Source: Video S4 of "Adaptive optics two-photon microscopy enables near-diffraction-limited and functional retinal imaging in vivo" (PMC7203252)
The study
The authors build a two-photon fluorescence microscope with adaptive optics, which measures and corrects the optical aberrations of the eye, and use it to image neurons, vessels and microglia through the pupil of anaesthetised mice.

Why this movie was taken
It belongs to the part on microglia, the resident immune cells of the central nervous system. The mice are Cx3Cr1-GFP transgenics, so green marks GFP-expressing microglia (the reporter can also label some blood-borne leukocytes). NMDA was injected into the eye as an acute model of retinal damage. The movie appears to match the figure panel recorded four hours after NMDA; the caption itself gives only the video number, so this timing is inferred. Single panel, one green channel, 12 frames; the printed clock runs from 0 to 22 min, so about 2 min per frame if evenly spaced. No scale bar is visible in the first and last frames, and the retinal layer is not stated.

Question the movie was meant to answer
What, if anything, do the cell body and the processes of a retinal microglial cell do over tens of minutes after NMDA treatment?

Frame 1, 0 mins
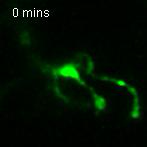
A retinal microglial cell, the resident immune cell of this tissue, sits here among neurons that have probably been injured by NMDA. In healthy retina, microglia hold their bodies still while branched processes extend and retract over minutes (PMC3026789). Intravitreal NMDA overactivates glutamate receptors and costs the retina ganglion-layer neurons and some amacrine cells within a day (PMC8123037). Stressed neurons can release ATP, which in brain makes microglia extend processes with bulbous tips through the P2Y12 receptor (PMC7769883), and dying cells also expose signals for engulfment. The movie tests whether this cell only moves its arms or also shifts its body.

At the start the cell has a compact, intensely GFP-filled soma and a few mostly unbranched processes. One thins to a neck and ends in a large bulb; a long, curved process beyond it carries a swelling along its length and another at its tip. Fainter arms loop beside the soma or curve beneath it, and a dim, beaded strand leaves the soma's opposite end toward the edge of the field. The bulbs are pools of cytoplasm, perhaps probing tips or early phagocytic cups, though one could be part of a neighbouring cell. The sparse arbor fits a reactive microglial cell, but dim or out-of-plane branches may be missed, and there is no pre-NMDA view for comparison.

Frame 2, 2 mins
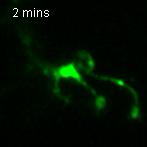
The cell is enlarging its looped arm while signal falls in its outlying processes, and its soma stays put. The loop beside the soma has filled out into a nearly closed ring with a dense spot, and the soma has raised a pointed corner facing it, probably as actin pushes membrane out and cytoplasm follows. The ring could be a cup around a target, but no target is labelled, and a curved arm would look the same. Its far limb appears to run into the base of the long process, which makes it likelier that the long process belongs to this cell.

Along the long process, the stretch between the mid-length swelling and the tip has thinned to a fine strand and lost its smaller second swelling, yet the tip has neither advanced nor retracted. The tip has itself lost about a fifth of its brightness, so cytoplasm from the strand did not simply collect there; it may have drained back toward the soma. The stalked bulb has also dimmed, by about a third, without moving, so a slight focus shift probably contributes, and one interval cannot settle it.

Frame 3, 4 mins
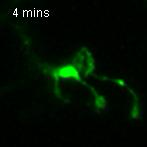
The microglial cell is now remodelling most actively in the looped arm beside its soma, while the cell body holds its position. The ring has grown into a taller, peaked loop. Its limb nearest the soma has filled in, its opening has narrowed to a slit, and the dense spot has spread along the outer limb. Actin-driven extension of thin membrane sheets could do this within two minutes, though tilt or focus could contribute. Such a quick change of outline weakens the idea of a settled cup around a round target, but does not exclude engulfment in progress.

The soma's pointed corner facing the loop has rounded off, perhaps as cytoplasm or cortical tension shifted locally. On the long process, the strand beyond the fixed mid-length swelling remains thin, making true thinning likelier than a momentary focus change. Its tip is more tapered but has not advanced, and the stalked bulb also stays anchored, so reshaping here still outpaces travel.

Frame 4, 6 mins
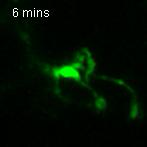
The microglial cell is now pushing cytoplasm out of its soma into the looped arm, while the cell body stays in place. A short, GFP-rich stub has grown from the soma's shoulder into the base of the loop's inner limb, which has broken from a diffuse sheet into separate clumps. Local actin assembly, with cytoplasm flowing in behind it, is the probable cause. The soma's opposite end has also filled out, so the cell may be feeding several process bases at once.

The loop's outer limb has thickened and now tapers down to touch the neck of the stalked bulb, as if it branches from that process. A dark gap separates it from the long process, so my earlier link between the two is weaker, and ownership of the long process is open again. The mid-length swelling there has lost about half its brightness, but the stretches on either side have not gained, so its cytoplasm has not simply spread along the process. The bulb and the arm beneath the soma dim too, which makes a dip out of the focal plane a likely contributor. Neither the long process's tip nor the stalked bulb has advanced appreciably.

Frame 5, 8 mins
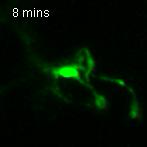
The microglial cell has drawn back the short stub it was pushing into the looped arm, so that advance was a brief protrusion rather than sustained feeding of the arm. The soma's shoulder is smooth again, only a faint remnant bridges to the loop, and the soma's opposite end has also slimmed. Rapid actin disassembly with cortical contraction could reverse a protrusion within two minutes, as in ordinary microglial probing. The loop persists, but with thinner limbs and a wider opening, which again argues against a cup closing on a target.

Meanwhile the stalked process has thickened at its root, where the loop's outer limb still meets it, and its bulb now tapers into the stalk, probably because cytoplasm is entering the neck. The mid-length swelling on the long process has brightened again together with the bulb, as expected if a passing focus dip had dimmed both. The arm beneath the soma has lost its small swelling and shows as a fainter, longer curve, through spreading or a focus change. The cell body has not moved appreciably.

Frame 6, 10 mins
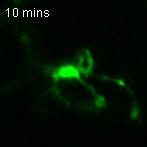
The microglial cell is again feeding its looped arm from the soma's shoulder, on the side where it withdrew a stub two minutes ago, so this site is probably a repeatedly active base for protrusion. GFP-rich cytoplasm now joins the shoulder to the loop's inner limb. The outer limb no longer reaches the stalked process but curves back to meet the inner one, making a U that has come open at its far end. This weakens my earlier idea that the loop branches from the stalk. Two arms rising from one base fit better than a cup sealing around a target, though a tilted sheet could look similar.

The arm beneath the soma now continues as a dim band all the way to the stalked bulb, across a stretch that was near background two minutes ago. Either a thin branch has filled with cytoplasm or it has risen into focus. The soma has become domed on the side facing the loop without shifting, as cortical tension and cytoplasm redistribute. The bulb has rounded up while signal spreads along its neck, so its tapered shape was transient. The long process keeps its swelling, while cytoplasm near its tip has become more compact, with no clear advance.

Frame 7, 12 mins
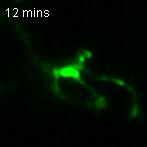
The microglial cell has collapsed its loop into a single hooked arm, now broadly continuous with the soma's shoulder. The lower part of the outer limb has disappeared, while cytoplasm has gathered into dense spots along the inner limb and at the hook's tip. The arm as a whole kept its GFP signal as it became narrower, so its cytoplasm was probably gathered up rather than lost from view, as actin disassembled on one side and contents flowed into the other. The limbs now join at the far end rather than the base, so my "two arms from one base" reading no longer holds, and a stable phagocytic cup is less likely still.

The soma's dome has flattened as its shoulder draws out into this arm, with no clear displacement of the body. A faint strand now spans part of the gap toward the long process, modestly reviving their link. That process's swelling has lengthened and the strand beyond it has partly refilled, probably through cytoplasm moving along it, while its tip remains anchored. The dim band beneath the soma no longer reaches the stalked bulb; since the bulb and the long process's tip dim as well, a slight focus shift may explain that loss.

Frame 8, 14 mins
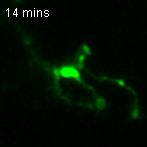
The microglial cell has straightened its hooked arm and swung the arm's tip away from the soma, by about a quarter of the soma's length in two minutes, while the cell body stays in place. The arm's total GFP signal held steady, so existing cytoplasm was probably carried outward as actin rebuilt behind the tip. The broad join to the shoulder has thinned, so the soma's feeding of this arm was again brief.

The arm beneath the soma again continues as a thin, beaded strand to the stalked bulb, along the same course as the dim band of four minutes ago. Its return on the same path fits a thin branch that was already there and has refilled or come back into focus better than new growth across the gap. Contact with the bulb is not resolved.

A faint strand now runs more continuously from the arm's base to the long process, strengthening the case that this process belongs to the cell. Its mid-length swelling has become compact again, and its tip remains essentially anchored.

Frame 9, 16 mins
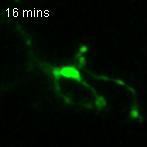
The microglial cell is gathering the end of its looped arm into a compact bulb while cytoplasm shifts along the long process, and its soma stays in place. The arm remains as far extended as before; its tip has rounded and brightened by about a third, and leans slightly toward the soma's side. A thin, kinked strand joins it to a separate lower swelling. Cortical contraction along the thin part could squeeze cytoplasm into both swellings this way.

The long process is now brighter and more continuous from the arm's base, further supporting its link to this cell. Its mid-length swelling has dimmed, while its tip has rounded and gained nearly four-fifths in brightness, so cytoplasm has probably moved outward toward the tip, which still holds its position. A faint wisp beyond the tip could be a new filopodium, but needs to persist.

The arm beneath the soma has gathered a brighter bead partway along, while the thin stretch from there to the patch beside the stalked bulb has changed little. That fits cytoplasm pooling within an existing branch, with no sign of growth toward the bulb.

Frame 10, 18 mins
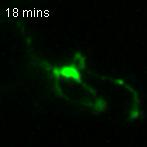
The microglial cell has drawn its looped arm back toward the soma, where it again forms a small loop. The compact tip bulb is gone, and the arm has lost about half its GFP signal in two minutes, so its cytoplasm did not simply redistribute into the loop's two limbs. Much of it has probably returned to the soma as actin disassembled and the cortex contracted, unless part of the arm left the focal plane. The soma's shoulder has risen toward the inner limb, reusing the site that sent out stubs earlier, and the soma's underside has become notched without the body moving. A loop that opens, unfolds and re-forms within minutes looks more like repeated probing than one continuous engulfment.

Along the long process, the anchored tip has lost about a third of its brightness while the stretch just before it has filled in, consistent with cytoplasm spreading back from the tip. The faint wisp beyond the tip did not persist, so it gives no support for a new filopodium.

The base of the long process has faded, the stalked bulb is dimmer and more diffuse with its neck barely visible, and the arm beneath the soma has lost its bead. Fading in several branches at once suggests that a slight focus shift contributes, although the long process's brighter distal stretch argues against uniform signal loss.

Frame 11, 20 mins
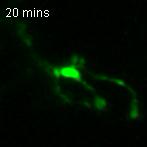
The microglial cell has broken its small loop into two short, blunt knobs beside the soma's shoulder, continuing the withdrawal of this arm. The loop's apex has opened and its outer limb has shortened, while a faint bridge still joins both knobs to the shoulder. Local actin disassembly would explain this, though a tilting sheet could too. The ring has now failed to persist again, which further weakens a lasting phagocytic cup around one target.

The long process is bright again near its base, and its mid-length swelling has stretched toward the soma, while the bend beyond has thinned and the stretch before the anchored tip has thickened. Cytoplasm is therefore probably shifting in local pulses along it.

The stalked bulb is compact and brighter again, and the arm beneath the soma has regained its bead. Recovery of these branches together with the long process's base suggests that their fading two minutes ago was partly a focus effect. The soma's underside notch has smoothed out, again without clear displacement of the body.

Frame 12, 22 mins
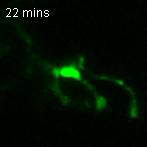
The microglial cell has taken in the inner knob of its looped arm, while the outer knob has become a slender, brighter rod. The arm's total signal is unchanged, and the shoulder beneath the lost knob has not clearly swollen, so cytoplasm from the inner knob may have shifted into the rod as actin disassembled on one side and rebuilt on the other. The outer limb has lengthened again, so my account of steady withdrawal of the whole arm was too simple. The rod still joins the soma's shoulder at its foot, with a cleft between them only higher up.

The arm beneath the soma has filled further and ends in a small swelling, while the patch beside the stalked bulb has faded, giving no support for convergence there. The stalked bulb has brightened and stretched toward its neck. The long process's mid-length swelling is little changed, its tip still anchored.

Over 22 minutes, this cell repeatedly reshaped its processes while its body stayed within about a tenth of its own length. That fits local probing by a stationary cell, but without a pre-NMDA view it cannot be attributed to injury.

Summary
Microglia survey nervous tissue by extending and retracting processes, and signals from injured neurons can redirect them. Over 22 minutes, this GFP-expressing cell kept its soma in place and remodelled its processes, most strongly an arm beside the soma's shoulder. That arm was already a faint loop at the start, filled out into a ring by 2 minutes and into a taller, peaked loop by 4, roughly doubling its outlined area; the soma sent a stub toward it at 6 and withdrew it by 8. It collapsed into a hook at 12 without losing signal, straightened and reached outward at 14, and held that reach at 16 with a compact bulb at its tip. It then lost about half its signal and drew back into a small loop at 18, split into two knobs at 20 and was a slender rod at 22. The long process and stalked bulb stayed anchored while their thickness and brightness fluctuated, partly because cytoplasm moved within them: the long process's tip brightened at 16 and its contents then spread back. The arm beneath the soma joined the stalked bulb as a dim band at 10 and again at 14, along one course, without sustained growth. Local actin turnover and cortical contraction probably drove these changes, but neither was labelled. Several branches dimmed together at 2, 6, 12 and 18 minutes, so focus shifts explain some of the fading.

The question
Partly answered. The cell body's centre stayed within about a tenth of the soma's length; only its outline changed, by a pointed corner at 2 minutes, a short stub at 6, a dome at 10 and a notch at 18. The processes were dynamic: the looped arm had a different form in nearly every frame, one reach of its tip covered about a quarter of the soma's length in two minutes, and it ended with about a third of its largest area. The tips of the long process and stalked bulb barely moved. I saw no migration, sustained convergence or confirmed engulfment. The movie shows what one cell did, but not whether NMDA caused it, because there is no untreated or pre-injection view, and none of the paper's other movies supplies one. Uninjured retinal microglia also keep their somata still while their processes move, and NMDA bathed onto retinal explants left process velocity unchanged (PMC3026789), so this behaviour is not by itself a sign of injury. The four-hour timing is inferred, and out-of-plane motion could be missed.

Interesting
1. Large shape changes are concentrated in one arm, while two other tips stay anchored (0 to 22 minutes). Actin activity or adhesion may be regulated separately in each process. I am confident of the difference, not its cause. Imaging an actin reporter in volumes, with adhesion or P2Y12 blocked, would test this.

2. The long process's mid-length swelling keeps its position while its shape and brightness change, ending at less than half its starting brightness. It could be an organelle cluster, a contact site or a bend through depth. I am fairly sure of its position but unsure of its identity. Mitochondrial or lysosomal labels with depth stacks, or later electron microscopy, could separate these.

3. The stalked bulb persists throughout as a filled pool, with no measurable dark centre at any time, although the same test picks out the looped arm's opening. It therefore gives no positive sign of an enclosed body, though one smaller than the resolution could hide. In brain, extracellular ATP makes microglia extend processes with bulbous tips through P2Y12 (PMC7769883), so it could instead be such a tip, although it did not advance. My confidence in either identity is low. Labelling dying ganglion cells and lysosomes in this reporter line, with P2Y12 blocked and untreated eyes as controls, would test both.

